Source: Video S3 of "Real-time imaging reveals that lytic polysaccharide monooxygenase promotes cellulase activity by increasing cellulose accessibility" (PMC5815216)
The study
The authors use enzyme assays and real-time atomic force microscopy (AFM) to study how a lytic polysaccharide monooxygenase (TrAA9A, from Trichoderma reesei) and a cellobiohydrolase (TlCel7A) interact with bacterial microcrystalline cellulose made by Gluconacetobacter xylinus. There are no living cells in the sample.

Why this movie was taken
It is one of the long recordings of cellulose with TrAA9A alone. A thin piece of never-dried cellulose on a poly-lysine-coated slide is scanned in liquid at room temperature. Nothing is fluorescent; the enzyme is unlabelled, predicted to be about 6 nm across, and the authors take particles of 6-10 nm as enzyme molecules. The substrate consists of ribbon-like structures, typically 30-150 nm wide. Single panel: peak force error (colour bar 1.3 nN, dark low, bright high), which brings out edges and texture and is not true height. 256 x 256 pixels at 1.5 Hz, so roughly 3 min per frame (calculated), about 6 h in all. No clock is printed; when the enzyme was added relative to the first frame is not stated. Scale bar 90 nm.

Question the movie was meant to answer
Where are enzyme-sized particles seen on the cellulose over several hours, do their positions change, and does the cellulose surface change?

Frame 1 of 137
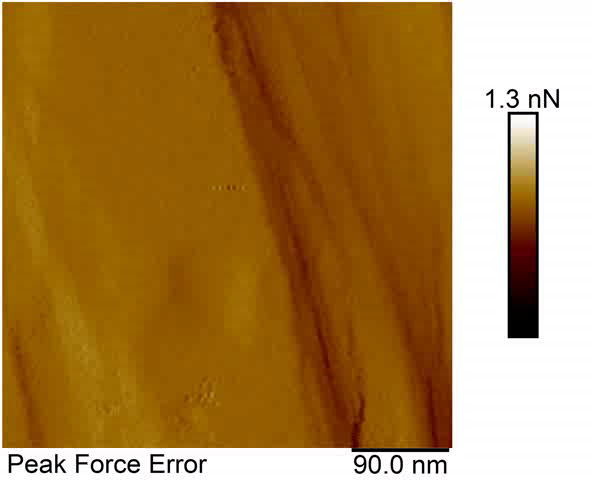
The system is bacterial cellulose meeting a single enzyme, TrAA9A. *Gluconacetobacter* extrudes glucan chains that crystallise into microfibrils, and these bundle side by side into ribbons. From other work, AA9 enzymes bind crystalline cellulose through a flat face carrying one copper ion. Given a reductant and O2 or H2O2, they oxidatively break chains within the surface, without threading a chain end through a tunnel as a cellobiohydrolase does. Such nicks could loosen fibrils and create new chain ends. The recording asks where enzyme-sized particles sit, whether they move, and whether the cellulose alters over hours.

This is probably not untouched cellulose. A companion recording of about 3 h with TrAA9A alone ends on what looks like this same ribbon in nearly this state. A broad, smooth face, probably one wide ribbon or several fused ones, borders a bundle whose lengthwise grooves mark boundaries between fibrils. The short forked crevice at one groove had sharpened late in that recording. The low, rounded swelling on the face had bulged out from the bundle margin there, so soft material was already leaving the edge. Discrete 6-10 nm particles cannot be picked out with confidence. The grainy patch on the face was also already there; it could be bound enzyme, loose chains or tip instability.

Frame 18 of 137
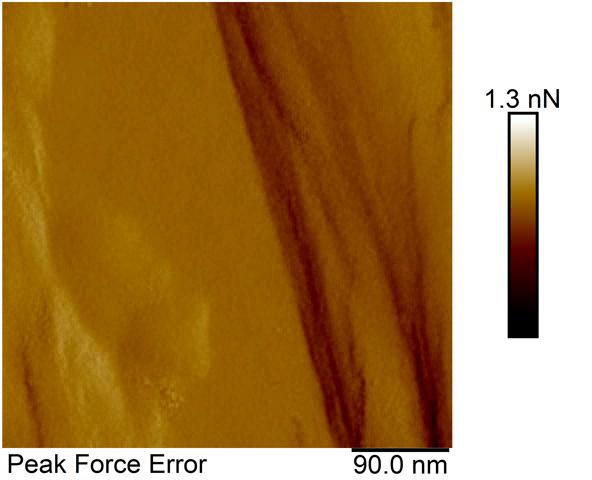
Soft material is leaving the bundle margin and creeping across the broad face. The rounded swelling already lying there slides about 40-45 nm farther from the bundle over some 50 min, slowing as it goes. Meanwhile the nearby bundle edge becomes ragged, and within about 15-20 min a second low mound pulls away from it. This mound crosses roughly 100 nm of face and by about 40 min lies beside the first. Because the bundle edge moves only a few nanometres, whole-sample drift cannot explain either journey. The mounds are far larger than one 6 nm enzyme; they may be loosened chains, thin fibrils or enzyme-cellulose aggregates, pushed or pulled in part by the tip.

Grainy clusters flare along the bundle edge and around the travelling mound, then clear. Their timing suggests the tip catching soft or mobile material, though bound TrAA9A is not excluded. An older grainy patch persists and shifts about 30 nm the same way as the swelling.

The ribbons hold their course. Their grooves read darker, but bright ridges also brighten and contrast across the whole field rises about 1.5-fold, so this alone does not show fibrils opening. The ragged edge smooths again, so it was not a fixed break.

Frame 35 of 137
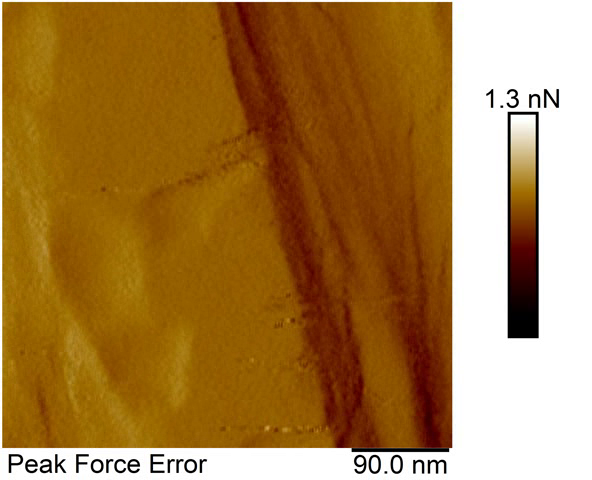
The bundle's seams are changing, though not as a crevice that simply lengthens. Over about 50 min the upper 30 nm or so of the forked crevice's inner arm becomes much more distinct, while its lower part loses definition as the main groove beside it turns broad and diffuse. Contrast across the whole field is nearly steady here, so the local change is not just a brighter display. Fibrils parting along weak lateral contacts would do this, and TrAA9A nicks could help; swelling, repeated tapping or changed tip contact remain alternatives.

On the broad face the two mounds settle beside each other, and the lower one creeps about another 20 nm away from the bundle. The grainy patch that had persisted fades, and another flares briefly on a neighbouring ridge, so neither is a lasting enzyme site.

Within the last 10 min a fresh packet of soft material leaves the bundle. An oblique grainy track over 100 nm long, starting at the bundle edge, forms the upper rim of a wedge-shaped mound, shaded like the earlier ones. That makes a moving mound more likely than a lone fibril. Dotted rows nearby follow scan lines, suggesting something mobile is disturbing the tip.

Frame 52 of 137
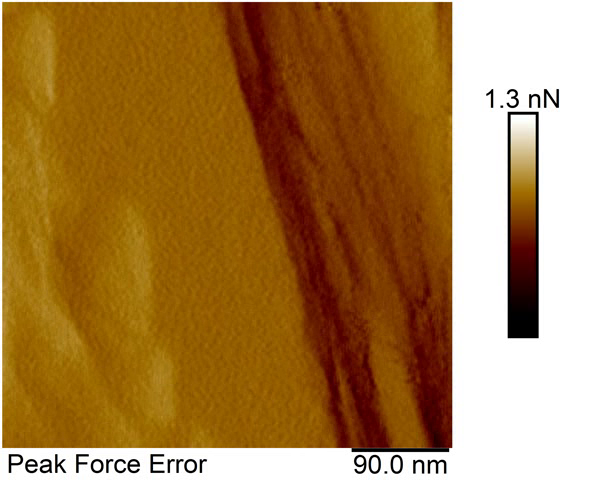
The bundle keeps loosening at existing seams, but not as one steadily advancing split. At its lower end the main edge groove resolves over the last half hour into two dark channels, about 22 nm apart, with a paler strand roughly 10-14 nm wide between them, as if a fibril group were separating from its neighbours. Higher up, the forked crevice's inner arm fades to broken segments, and the fine far-side groove turns diffuse and ragged. Individual seams therefore vary with contact as well as structure. TrAA9A nicks, swelling and tip force all remain possible causes.

The packet that had just left the bundle seems to join the pile on the face. By the next scan only a short streak remains, now at the upper rim of the upper swelling, and within about 10 min that swelling extends farther along the face and stays larger. The track was thus part of moving material, not a cut in the ribbon. Fainter oblique tracks cross toward the lower swelling soon after. The lower swelling itself creeps some 15-20 nm farther from the bundle, then nearly stops, while the bundle edge moves only a few nanometres the other way. Grains flicker briefly and none can be followed as a single enzyme. The late fine ripple across the face is probably feedback noise.

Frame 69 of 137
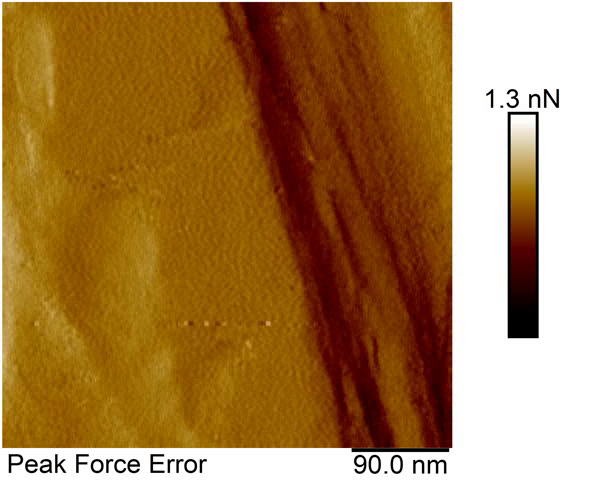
The margin keeps shedding soft material while the crystalline ribbons stay in register. Ragged patches appear at several points on the edge, and oblique ridges, one over 100 nm long, span from it across the broad face toward the lower swelling. Each is gone or replaced within a scan or two, too brief for a fixed fibril. They are shaded on their two sides like the earlier mounds, so they are probably packets of loosened chains or aggregates crossing the face during a scan, with the tip perhaps pushing them. The latest also runs to grains near the upper end of the larger swelling. By the end the lower swelling has gained about 10 nm on its side facing the bundle, as if some of this material had been added there. TrAA9A could have freed such chains, but nothing here shows cleavage, and no grain can be followed as one enzyme.

Within the bundle, the pale strand between the two lower channels persists at about 12-16 nm wide, and a crevice some 25-30 nm long beside it keeps reappearing in nearly the same place, so these are probably real fibril boundaries. The far-side seam is sharp again, so its earlier blurring was not lasting damage. The larger swelling barely moves.

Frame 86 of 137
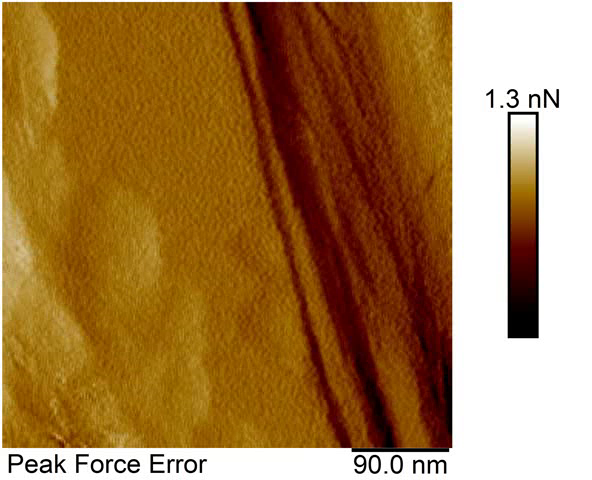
The strand first noted between the two lower channels now stands apart along the whole visible bundle edge, over 400 nm, so the margin probably consists of one continuous fibril or thin fibril group. Its outer seam sharpens first at the lower end, then upward, within about 10-12 min. Over that time the seam steps some 10 nm outward at the lower end, and its distance from the main groove there nearly doubles, from about 23 to 44 nm. The strand is now about 12 nm wide near the upper end and 24 nm lower down.

So fast a change suggests that a strand already loosened was shifted or exposed; surface clearing, tip force or a changed tip could each contribute. Earlier TrAA9A nicks might have weakened it, but no cutting is seen. The short inner crevice fades, so separation is not general.

Just before this, the margin shed several packets of soft material. They lean one way and then the other in successive scans, as moving material would if scanned alternately up and down. They travel away from the bundle and come to rest against the older swellings, so the new lower mound that makes the pile reach closer to the bundle was added from the margin rather than split off the large swelling. No grain persists as an identifiable enzyme.

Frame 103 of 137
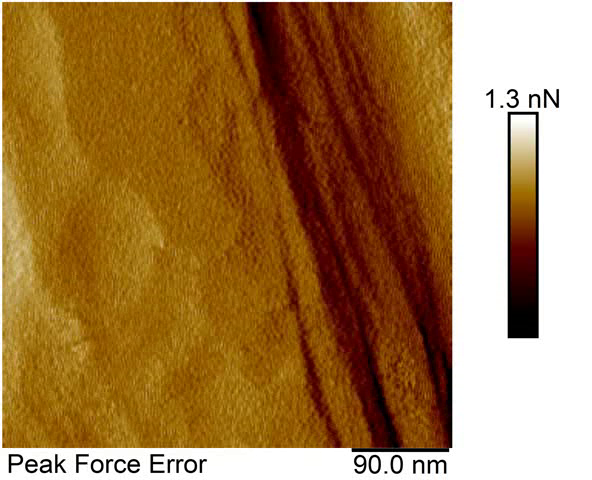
The marginal strand goes on broadening at its lower end while its outer seam is covered higher up. At the lower end the seam stays sharp, its spacing from the main groove grows from about 44 to 58 nm, and the pale strand widens from about 24 to 33 nm. That part has not closed again.

Near the upper end the seam is first disturbed about 15-20 min into this interval. Some 15 min later, dark-rimmed lobes bulge from the middle of the seam onto the broad face, and by the end a ragged band stands up to about 50-60 nm from the bundle, running obliquely back to its edge. Roughly 150 nm of seam has lost its definition behind it. A thin layer of chains or fibrils, perhaps with TrAA9A, is probably lifting or spreading from the margin; tip dragging could do this too, and the seam may be masked rather than healed.

Earlier, at least two more mounds left the lower margin. One about 40 nm across moved roughly 40 nm in about 15 min, and both joined the lower pile, which is now a group of lobes.

Deeper in the bundle, the wide groove resolves into narrower channels toward its lower end. Enzyme-sized grains crowd the pale ridge beside it, but only in the last two scans, so stable binding cannot be claimed.

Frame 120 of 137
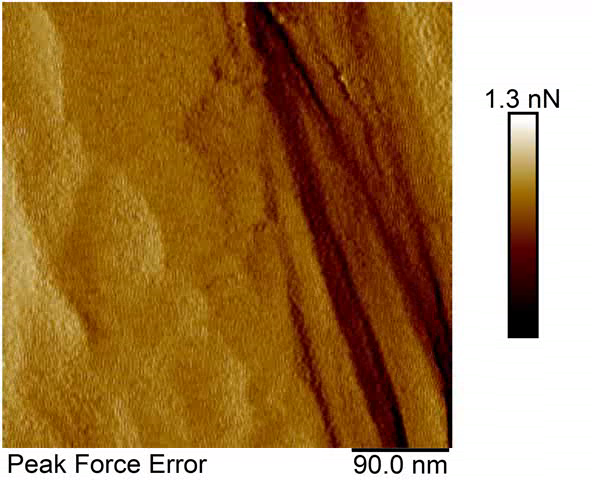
The bundle opens along an inner fibril boundary, and then its upper end rearranges abruptly, between two successive scans about 3 min apart. Some 10 min into the interval a channel beyond the main groove darkens near the upper end and stays, nearly parallel to its neighbours, for about 35 min. Then it is replaced by a slanting channel, more oblique than the fibrils beside it, that meets the main groove and leaves a wedge of cellulose between them. The lower bundle and main groove barely move, so drift cannot explain it. Because the new line cuts across the older seams, a surface fibril group may have swung aside or a thin surface layer torn; contact may also have switched to another boundary. TrAA9A nicks could ease such slippage, but tip force could too.

The ragged band on the soft face fades to an indistinct outline and sharpens again near the upper end as the bundle rearranges, some 60 nm out. In between, short ridges appear between it and the large swelling, then fade over about half an hour. Behind it the strand's outer seam partly recovers, consistent with covering rather than closure, and the strand's lower part stays about 35 nm wide.

The earlier crowded grains clear, reappearing only briefly at the lower end. A few bright enzyme-sized points now lie along upper fissures; fibril fragments or tip snags could look the same.

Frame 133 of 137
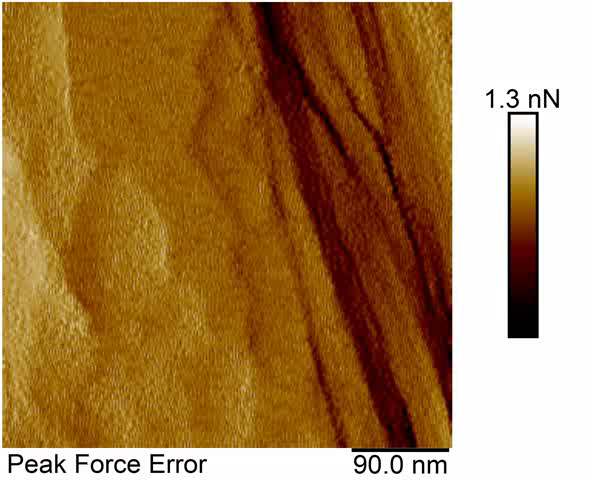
A loose layer beside the bundle now behaves more like a coherent sheet than scattered debris. Its ragged margin on the soft face becomes a continuous outline, then extends downward over about half an hour, breaking into lobes on the way, until it runs roughly 300 nm, some 50-70 nm from the marginal strand. The strand's seam, nearly continuous early on, breaks up mid-edge as the margin passes and only partly returns. A thin layer of fibrils or chains peeling or spreading from the bundle would fit, though tip dragging could push it too.

Deeper in the bundle, opening shifts between neighbouring boundaries. The slanting channel fades along its lower course while a seam beyond it, first ragged and kinked, becomes a sharp fissure about 200 nm long. On the way, a jagged line several times bridges the two across the fibril direction, mostly in the last 15 min. This is the nearest thing to a transverse break, but it changes from scan to scan and is gone by the end, so snagged loose fibrils or a skipping tip explain it better than a lasting cut. TrAA9A nicks might weaken such contacts, but cutting is not visible.

The bright points on the upper fissures clear quickly, and later grains at the mid-edge, lower end and upper fissure are equally brief, so none shows lasting enzyme binding.

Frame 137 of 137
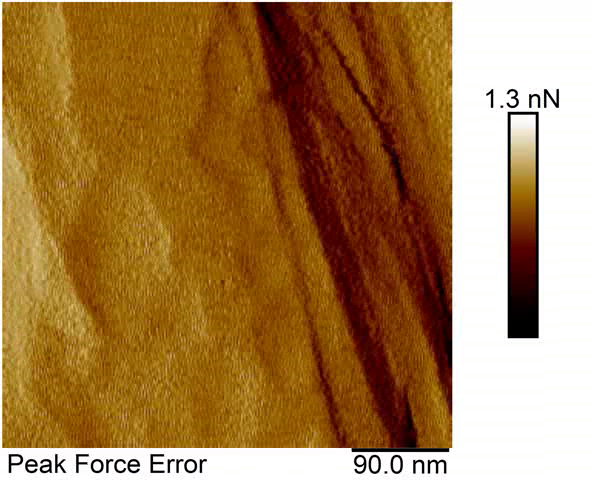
Opening keeps passing between neighbouring fibril boundaries in the bundle. Over about 12 min the slanting channel fades step by step to a diffuse band. Meanwhile the upper part of the seam beyond it, briefly ragged, becomes a clean dark fissure reaching toward the bundle's upper end. In the last 3 min or so its lower 100 nm loses definition. Fibril groups probably part at one contact as they settle at another, though changing tip contact could look the same.

On the soft face, the sheet's upper lobe holds its outline, but its lower margin bulges, then blurs, so "coherent sheet" fits only the upper part. Grains at the upper margin clear within a frame or two.

After about 6 h the main ribbons keep their course, while seams and soft surface material have repeatedly rearranged. TrAA9A nicking could contribute, but this recording shows neither cleavage nor a traceable enzyme, and without an enzyme-free comparison here, tip force and swelling remain possible causes.

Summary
The system is ribbons of crystalline cellulose microfibrils exposed to TrAA9A. From other work, AA9 enzymes use copper to oxidise chains within crystal surfaces. In wood-pulp fibres such attack left weak points, and fibrils came apart intensely once mechanical force was added (PMC5223172). Here the main ribbons kept their course for about 6.4 h, while their seams and a soft surface layer rearranged.

The start was probably not enzyme-free: a companion recording of about 3 h with TrAA9A appears to end on this same ribbon. From the first hour, low mounds pulled away from the bundle margin, crossed up to about 100 nm of the broad face and piled up there. Oblique tracks at about 1.6 h and later were part of this traffic. From about 2.1-2.4 h a pale strand, 10-14 nm wide, stood out in the margin groove. At about 4.0 h its outer seam ran the full visible edge, over 400 nm. At its lower end the strand kept widening, to about 37 nm, while higher up the seam was covered by a layer that took on a sheet-like outline. At about 5.6 h the bundle's upper end rearranged within about 3 min, when a slanting channel replaced a parallel one. By the end that channel had faded and a fissure beyond it was sharp. Contrast and noise rose through much of the movie, so darkening alone is weak evidence of opening. Enzyme, swelling and tip force are all possible drivers.

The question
The movie answers this partly. Grains near enzyme size appear along the bundle margin and on the soft face (frames 7, 35), on a pale ridge (frame 103) and on upper fissures (frame 120). Most clear within minutes. In other work, single molecules of a related LPMO stayed on cellulose nanocrystals for about a minute and did not move while bound (PMC5638905). At about 3 min per frame such binding could not be followed here, so neither enzyme identity nor enzyme movement is shown. What visibly moves is larger: mounds tens of nanometres across, travelling away from the bundle.

The cellulose surface does change: compare frames 1, 18 and 92 for mounds, 69, 86 and 120 for the strand, and 118, 119 and 137 for the upper seams. However, no cleavage or clear loss of a ribbon is visible. Without an enzyme-free comparison, the changes cannot be assigned to TrAA9A.

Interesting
1. Mounds repeatedly leave the bundle margin and accumulate on the face (frames 8-14, 35-38, 75-92). They could be freed chains, thin fibrils or enzyme-cellulose aggregates. I am confident that they move outward, unsure what they are or whether the tip drives them. Rotating the scan direction, lowering the force, and labelled or copper-free enzyme would help.

2. A marginal strand separates along its outer seam, then widens at its lower end from about 13 to 37 nm (frames 52, 86, 120, 137). It may be a weakly bonded fibril group. I am fairly sure of the widening, less sure whether the strand moved or more of it was exposed. Simultaneous height and adhesion maps, with and without active enzyme, would test this.

3. The bundle's upper end switches in a single scan, and opening then passes to the next fissure (frames 118, 119, 133, 137). A surface layer may have slipped or torn under strain. Confidence is moderate to low, because changed tip contact could look alike. Reversing the scan direction, varying force and replacing the tip would help.

